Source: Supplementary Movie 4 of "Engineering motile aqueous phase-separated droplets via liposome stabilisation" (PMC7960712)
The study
The authors make cell-free, all-water emulsions. Droplets of a dextran-rich solution sit in a PEG-rich solution, with small lipid vesicles (liposomes, about 0.1 µm filter-extruded) added to the mixture. They then add different liquids to the chamber and film how the droplets respond.

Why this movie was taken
It belongs to a set comparing additions of water, PEG-rich phase and dextran-rich phase. Here PEG-rich phase, the same kind of liquid that surrounds the droplets, is added. The view is a single greyscale fluorescence panel; by the paper's convention this is the rhodamine channel, where brightness reports liposomes carrying the rhodamine lipid DOPE-Rh. There are no living cells. The volume added, and where and exactly when it was added, are not stated for this movie. The printed clock runs from 00:00 to 02:00 over 121 frames, most likely minutes:seconds (about 1 s per frame), though its units are not labelled. Scale bar 50 µm.

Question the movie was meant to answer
After PEG-rich phase is added, do the position, size, number or fluorescence pattern of the droplets change, and if so, how and where?

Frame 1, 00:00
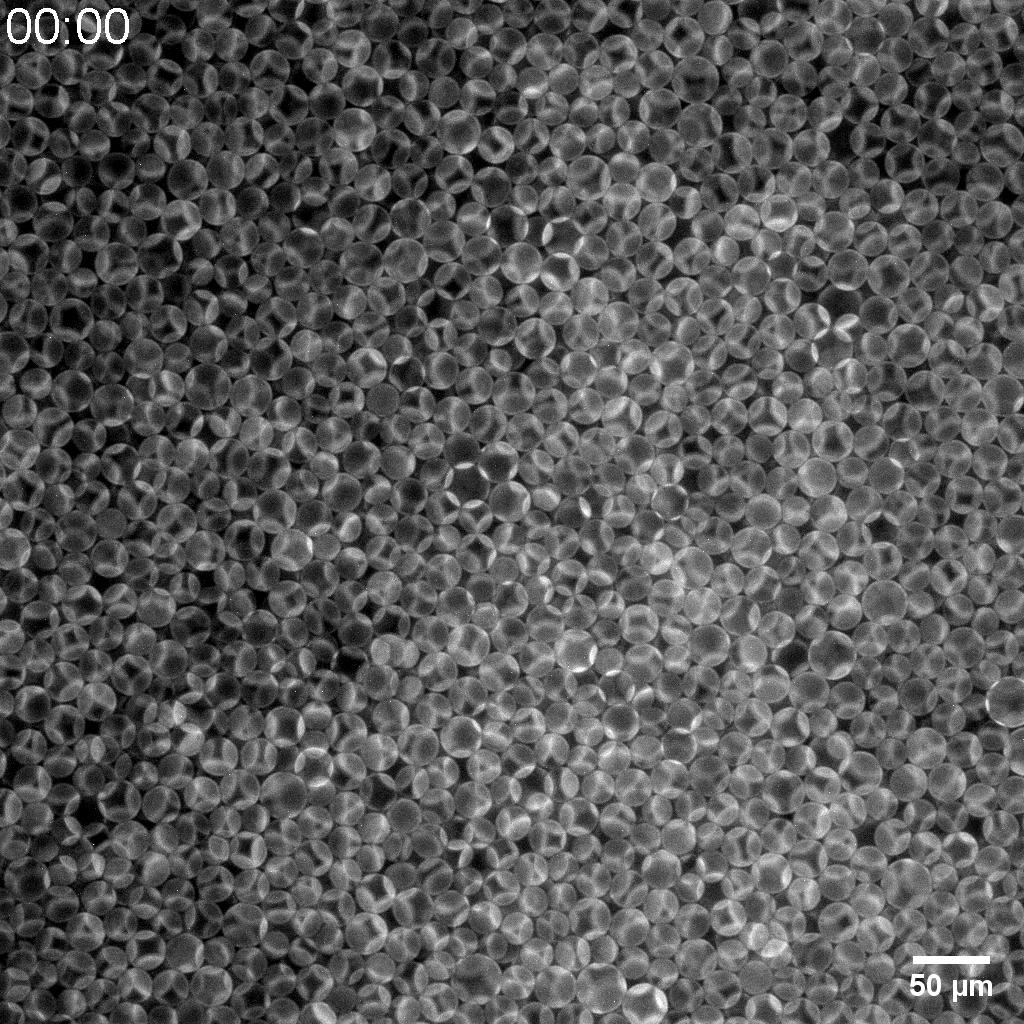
The filmed system is a cell-free, all-water emulsion, often used as a model of membraneless compartments. PEG and dextran separate into two watery phases, leaving dextran-rich droplets in a PEG-rich continuous phase. The boundary has very low tension and passes water and small solutes. In related emulsions, liposomes about 0.1 µm across collect at this boundary because they cover some of the contact between phases; their mutual repulsion and crowding slow droplet fusion without sealing the droplet.

At clock 00:00 the droplets form a crowded, apparently multilayered population, mostly about 15–30 µm across. DOPE-Rh outlines their rims, while many centres and the gaps between them are dimmer, so the labelled liposomes sit mainly at the interfaces. Many neighbours touch yet stay separate and round, as expected of a stabilised emulsion, though one frame cannot show how long they last. The bright lens-shaped patches are probably where droplets at different depths overlap, or where coated surfaces press together, rather than separate lipid compartments.

Adding PEG-rich phase supplies more of the surrounding liquid. If it matches the existing phase, it should cause little osmotic or compositional imbalance, so the test is whether droplets merely get carried by flow or also change size, number or coating. No response can be judged yet.

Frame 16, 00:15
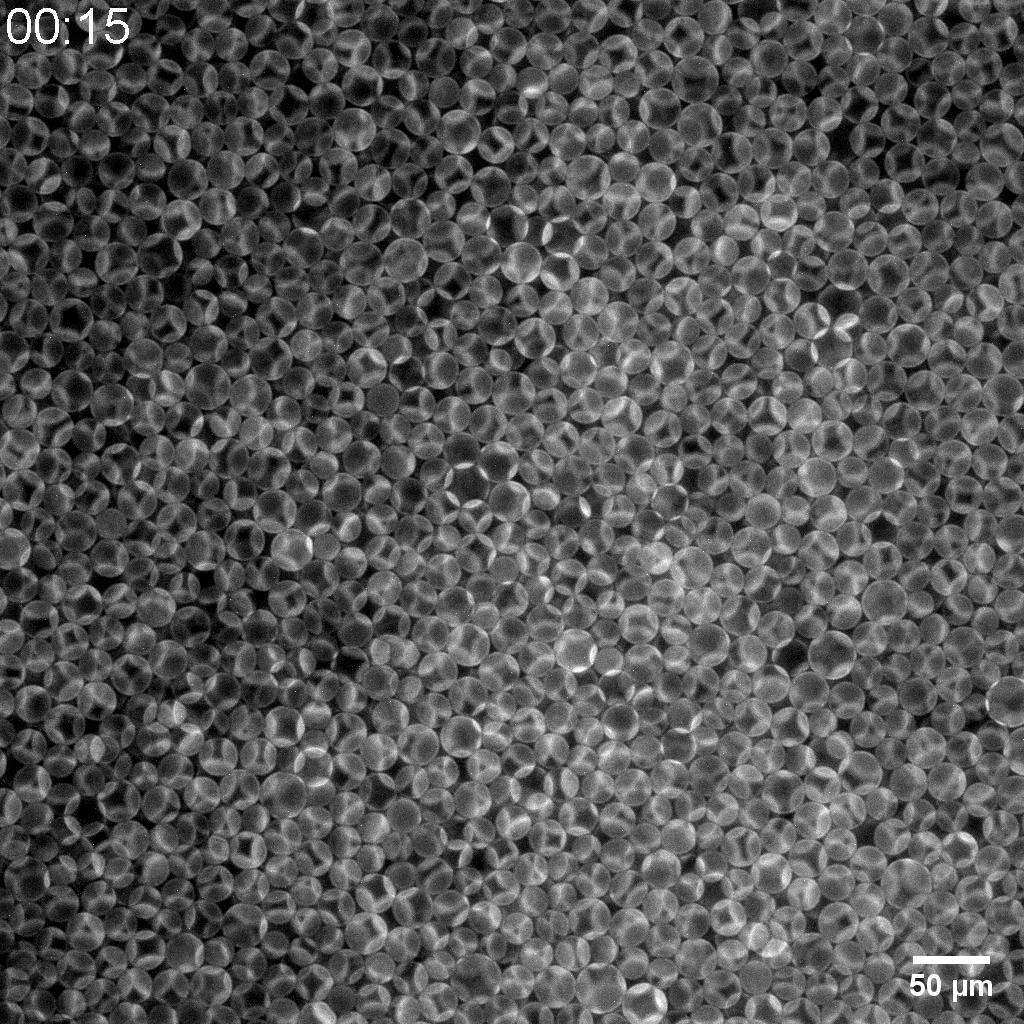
The droplets are at rest: over these 15 seconds the same individuals keep their neighbours, positions and diameters, and I see no fusion, shrinkage or flow. In PEG/dextran mixtures without a stabiliser, touching droplets generally merge readily, so the persistence of so many contacts supports the earlier reading that the DOPE-Rh liposome coat is holding the droplets apart. The rims stay outlined, with no visible shedding of liposomes into the surrounding PEG-rich phase or the droplet interiors.

The packing probably explains the stillness. Dextran-rich droplets are usually denser and settle, and droplets this large would diffuse less than about a micrometre in this time. The lens-shaped patches also stay fixed, as expected if they come from overlaps or contacts in a static pile.

Because the time of addition is unknown, this could be the baseline before PEG-rich phase arrives or an early lack of response; the interval cannot separate the two.

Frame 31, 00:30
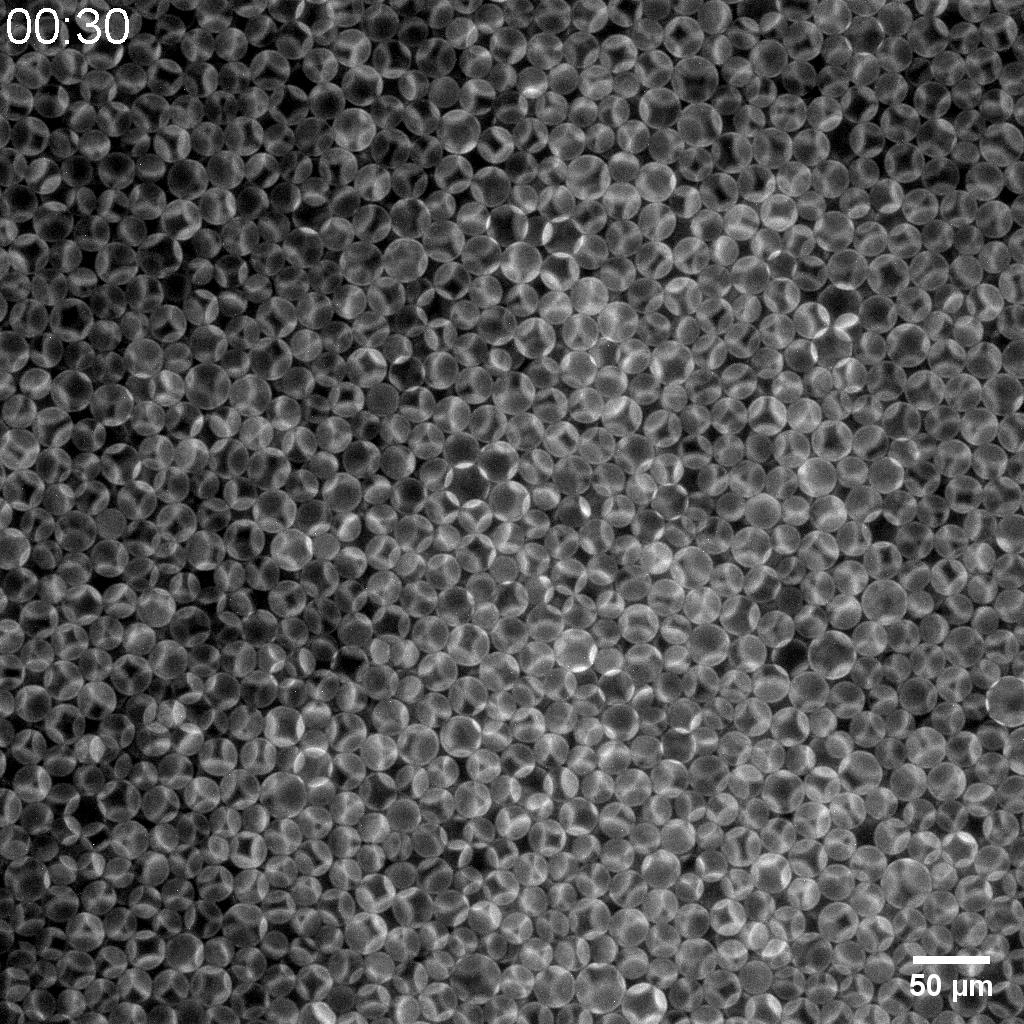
Nearly all droplets stay put from 00:15 to 00:30, but one droplet in a layer above or below the sharpest one enlarges abruptly between 00:20 and 00:21. Its outline, visible where it overlaps its neighbours, expands on several sides within one second, from about 20–21 to about 23 µm, and the middle of the overlap dims; both changes last. Water uptake would probably be slower and shared with nearby droplets, so the simplest reading is that it fused with a droplet out of view. The joining itself is not resolved, and a sudden rise or fall of the droplet could also change its outline.

Elsewhere the DOPE-Rh rims and contacts persist, so the liposome coat still appears to hold the great majority of contacts apart, though perhaps not all. The signal fades a little but unevenly, with almost no loss on one side of the pile and about 5–6% on the other, so bleaching need not be the whole cause; the PEG-rich gaps do not brighten, which argues against liposome release.

A single local event without collective drift gives no sign that the added PEG-rich phase has reached this layer, and any exchange of water across most interfaces is balanced or slow.

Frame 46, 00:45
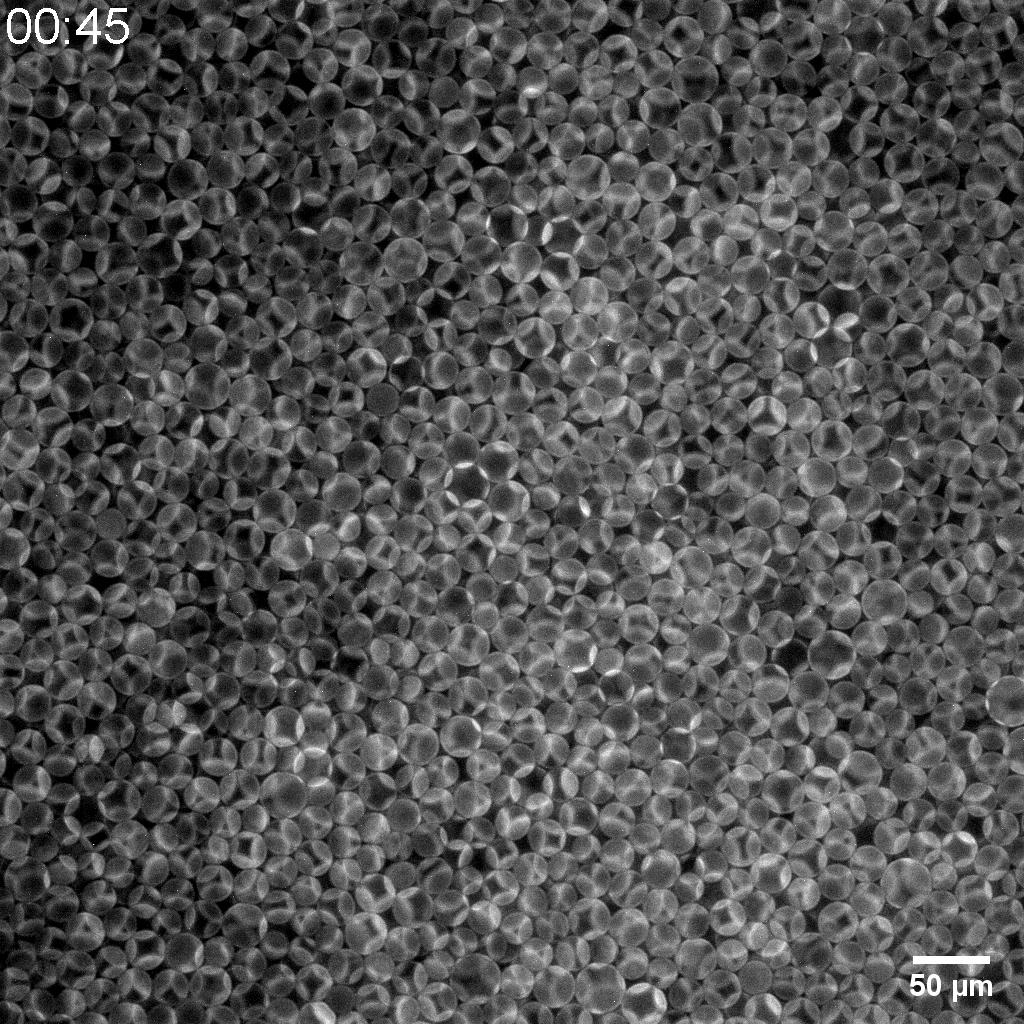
One small group of droplets reorganises between 00:35 and 00:36 while the rest of the pile stays at rest. A droplet about 15 µm across, lying above or below a gap and overlapping three sharper neighbours, disappears within one second: all three overlap patches go together. At the same moment the edge of a larger droplet in its layer moves several micrometres towards the vacated place and its overlap grows. The best explanation is that the small droplet fused into the larger one, since it is too big to diffuse or settle out of view so quickly. The instant of joining is not captured, so this remains an inference.

The liposome coat therefore probably slows fusion rather than forbidding it: hundreds of other contacts survive the same interval. The neighbours in the sharper layer hardly move, so the event is local and does not look like flow.

A nearby droplet with three bright overlap patches gradually brightens without moving or changing size. That smooth change probably comes from the overlapping droplets or from a slow focus change, not from new liposomes arriving. Nothing marks the arrival of PEG-rich phase.

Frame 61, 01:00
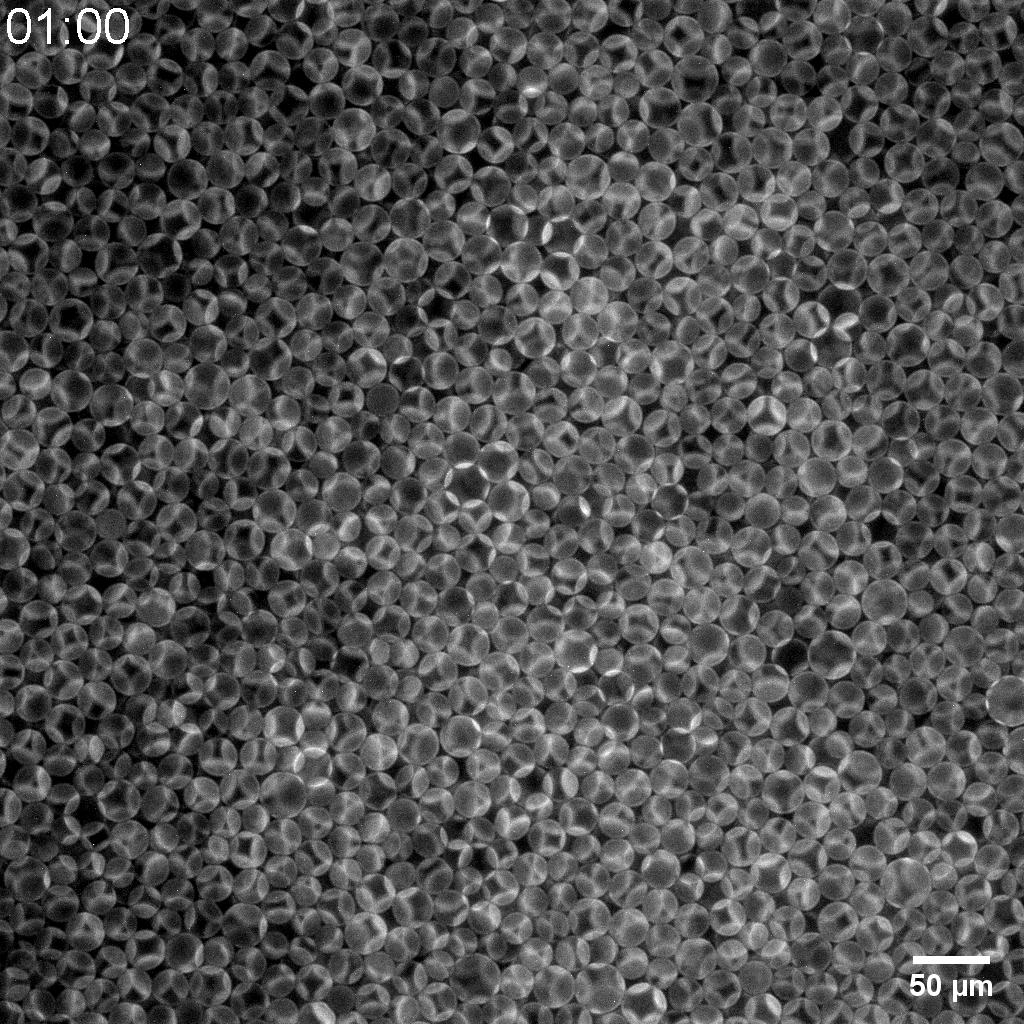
The pile undergoes several separate, sudden rearrangements in these 15 seconds, though most droplets keep their neighbours and size. Between 00:52 and 00:53 a dim droplet overlapping two neighbours vanishes from one spot. Between 00:54 and 00:55 a droplet of another layer grows from about 17 to 20 µm across in one second, roughly a 60% gain in volume, and stays that size. Between 00:57 and 00:59 a knot of small overlapping outlines collapses into fewer, larger ones, a PEG-rich gap opens beside it, and droplets within about 45 µm shift by roughly half a micrometre to a micrometre.

Fusion explains these changes best: merging removes an outline, enlarges another and frees space that neighbours relax into. Each joining occurs faster than the frame interval, so fusion is inferred rather than watched, and some of the changes could involve droplets slipping in depth.

The sites are scattered, with no common direction or advancing front, so this looks more like occasional failure of the liposome coat in a crowded pile than a wave of incoming PEG-rich phase. Weak mechanical disturbance from the addition could still contribute. Elsewhere DOPE-Rh stays on rims and contacts, and small droplets persist beside larger ones, so dextran transfer between intact droplets remains undetected.

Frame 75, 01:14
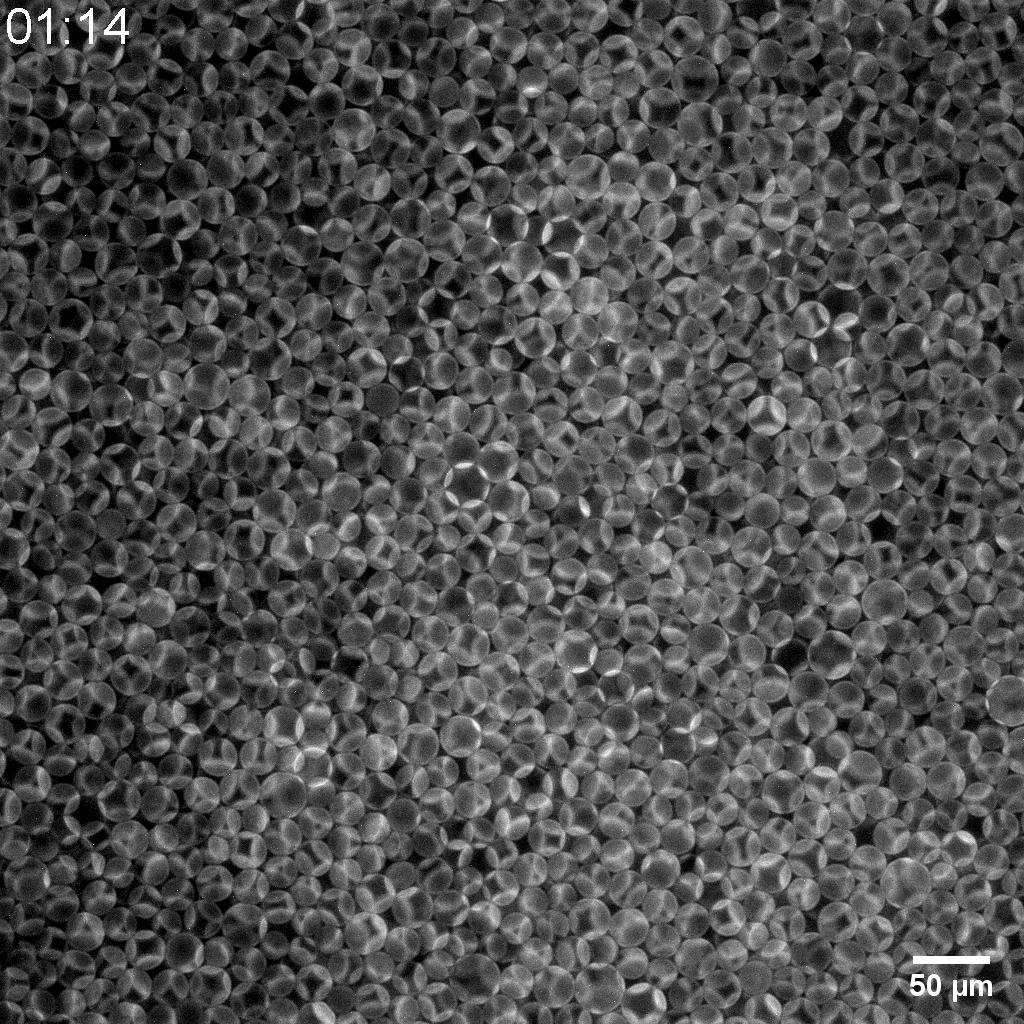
The emulsion is quiet between 01:00 and 01:14, with no abrupt rearrangement that I can make out. Even a droplet ringed by about six close neighbours keeps every bright contact patch in place. The small gaps of PEG-rich phase, including the one opened by the collapse just before, stay open. The DOPE-Rh signal is about 2% dimmer, but the rims stay outlined and the gaps stay dark, so the liposome coat shows no sign of coming off.

The return to rest suggests that each suspected fusion disturbs only its neighbours and does not trigger a cascade through the pile, as expected if most coats remain intact.

The lack of collective motion has one further possible explanation. If the droplets have settled into a pile, as is usual for dextran-rich droplets, added PEG-rich phase could spread above them and leave the imaged layer undisturbed. Matched liquid would then reach the droplets slowly and give them little reason to exchange water or polymer. This is a guess, because neither the entry of the liquid nor the depth of the imaged layer is shown.

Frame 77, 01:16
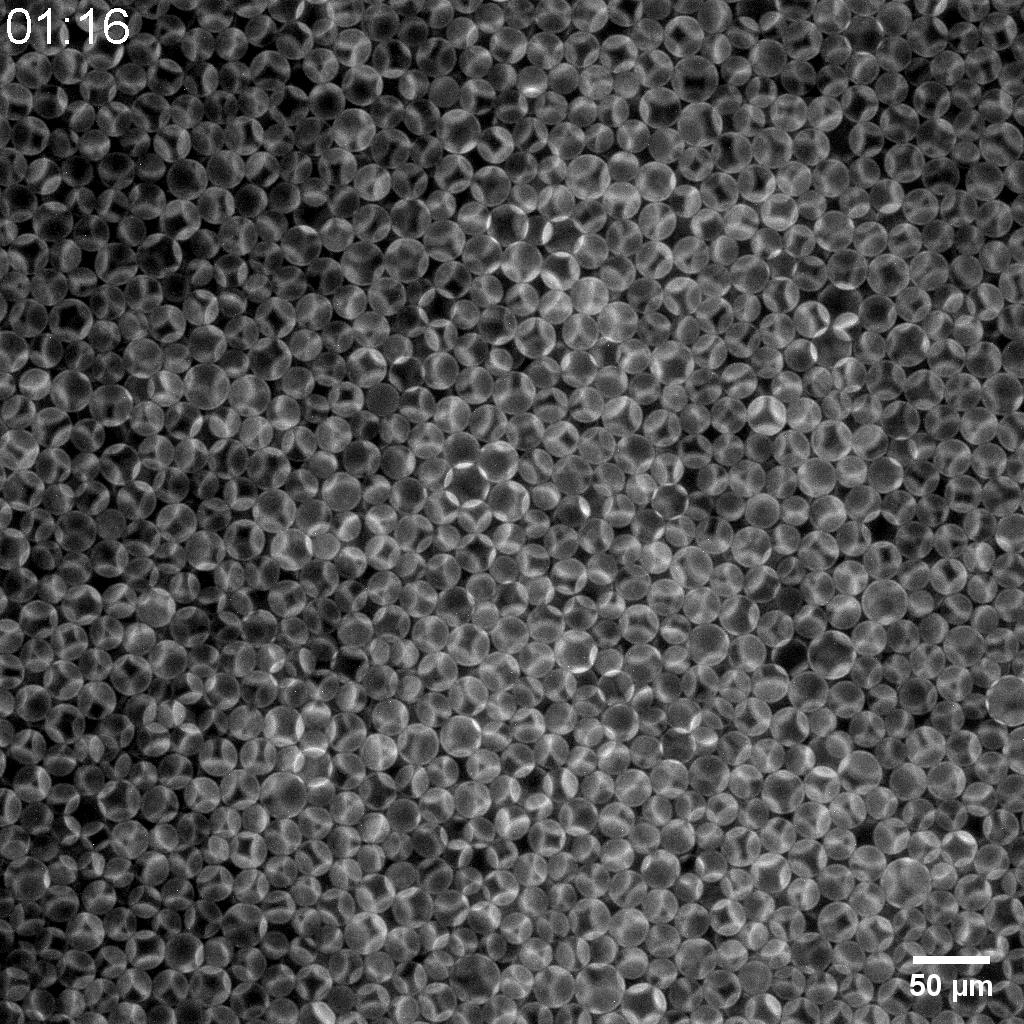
The emulsion stays at rest through these two seconds. Individual droplets keep their neighbours, diameters and round outlines, including the one ringed by close neighbours, and none fuse, swell or drift. DOPE-Rh still marks the same rims and contact patches. Some patches may look slightly softer, but the difference is too small to separate from flicker or a slight focus change, and the dark PEG-rich gaps give no sign that liposomes are leaving the interface.

Two seconds is long enough to reveal strong flow through this layer, so none is reaching it yet. It is too short to test slow exchange of water or polymer between the phases. The interval therefore adds little to the case for a stabilising coat, and whether the added PEG-rich phase has arrived remains open.

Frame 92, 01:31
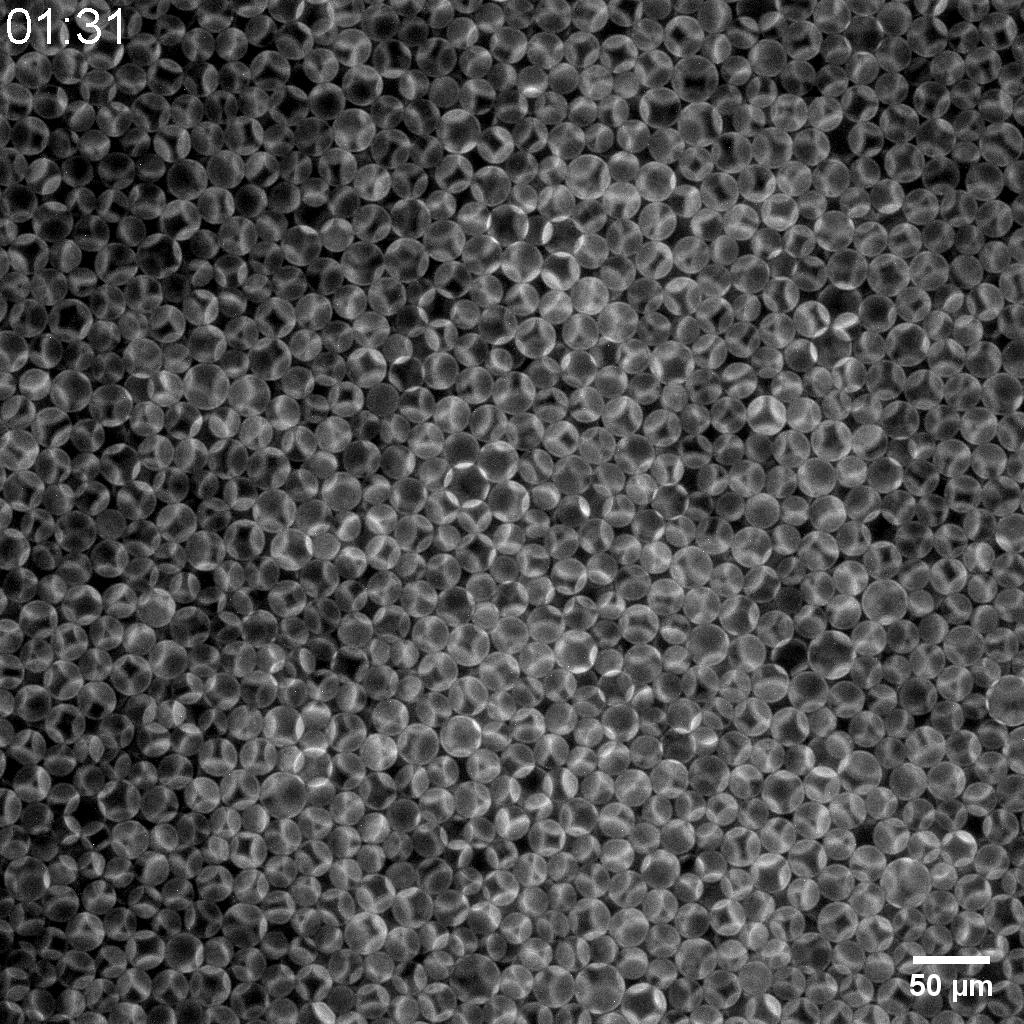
Two further small, sudden changes interrupt an otherwise still pile between 01:16 and 01:31. Between 01:24 and 01:25 one overlap patch dims and nearby edges shift slightly. Between 01:30 and 01:31 a bright overlap dims while the lower edge of the overlapping droplet moves outward. The second resembles earlier changes that probably came from fusion in a layer above or below, but a small movement of that droplet would look much the same. In the sharper layer, droplets keep their neighbours, diameters and round outlines.

One droplet with a uniformly dim interior and few bright patches remains dim beside brighter neighbours. Liposomes therefore show no visible net movement from coated neighbours onto it, which fits particles held firmly at their own interfaces. This is weak evidence, because the droplet may look dim simply because fewer droplets overlap it above or below.

The suspected fusions continue at scattered sites and remain rare among many lasting contacts, so the liposome coat appears protective but imperfect. Nothing shows a broad water or polymer imbalance, or the arrival of PEG-rich phase.

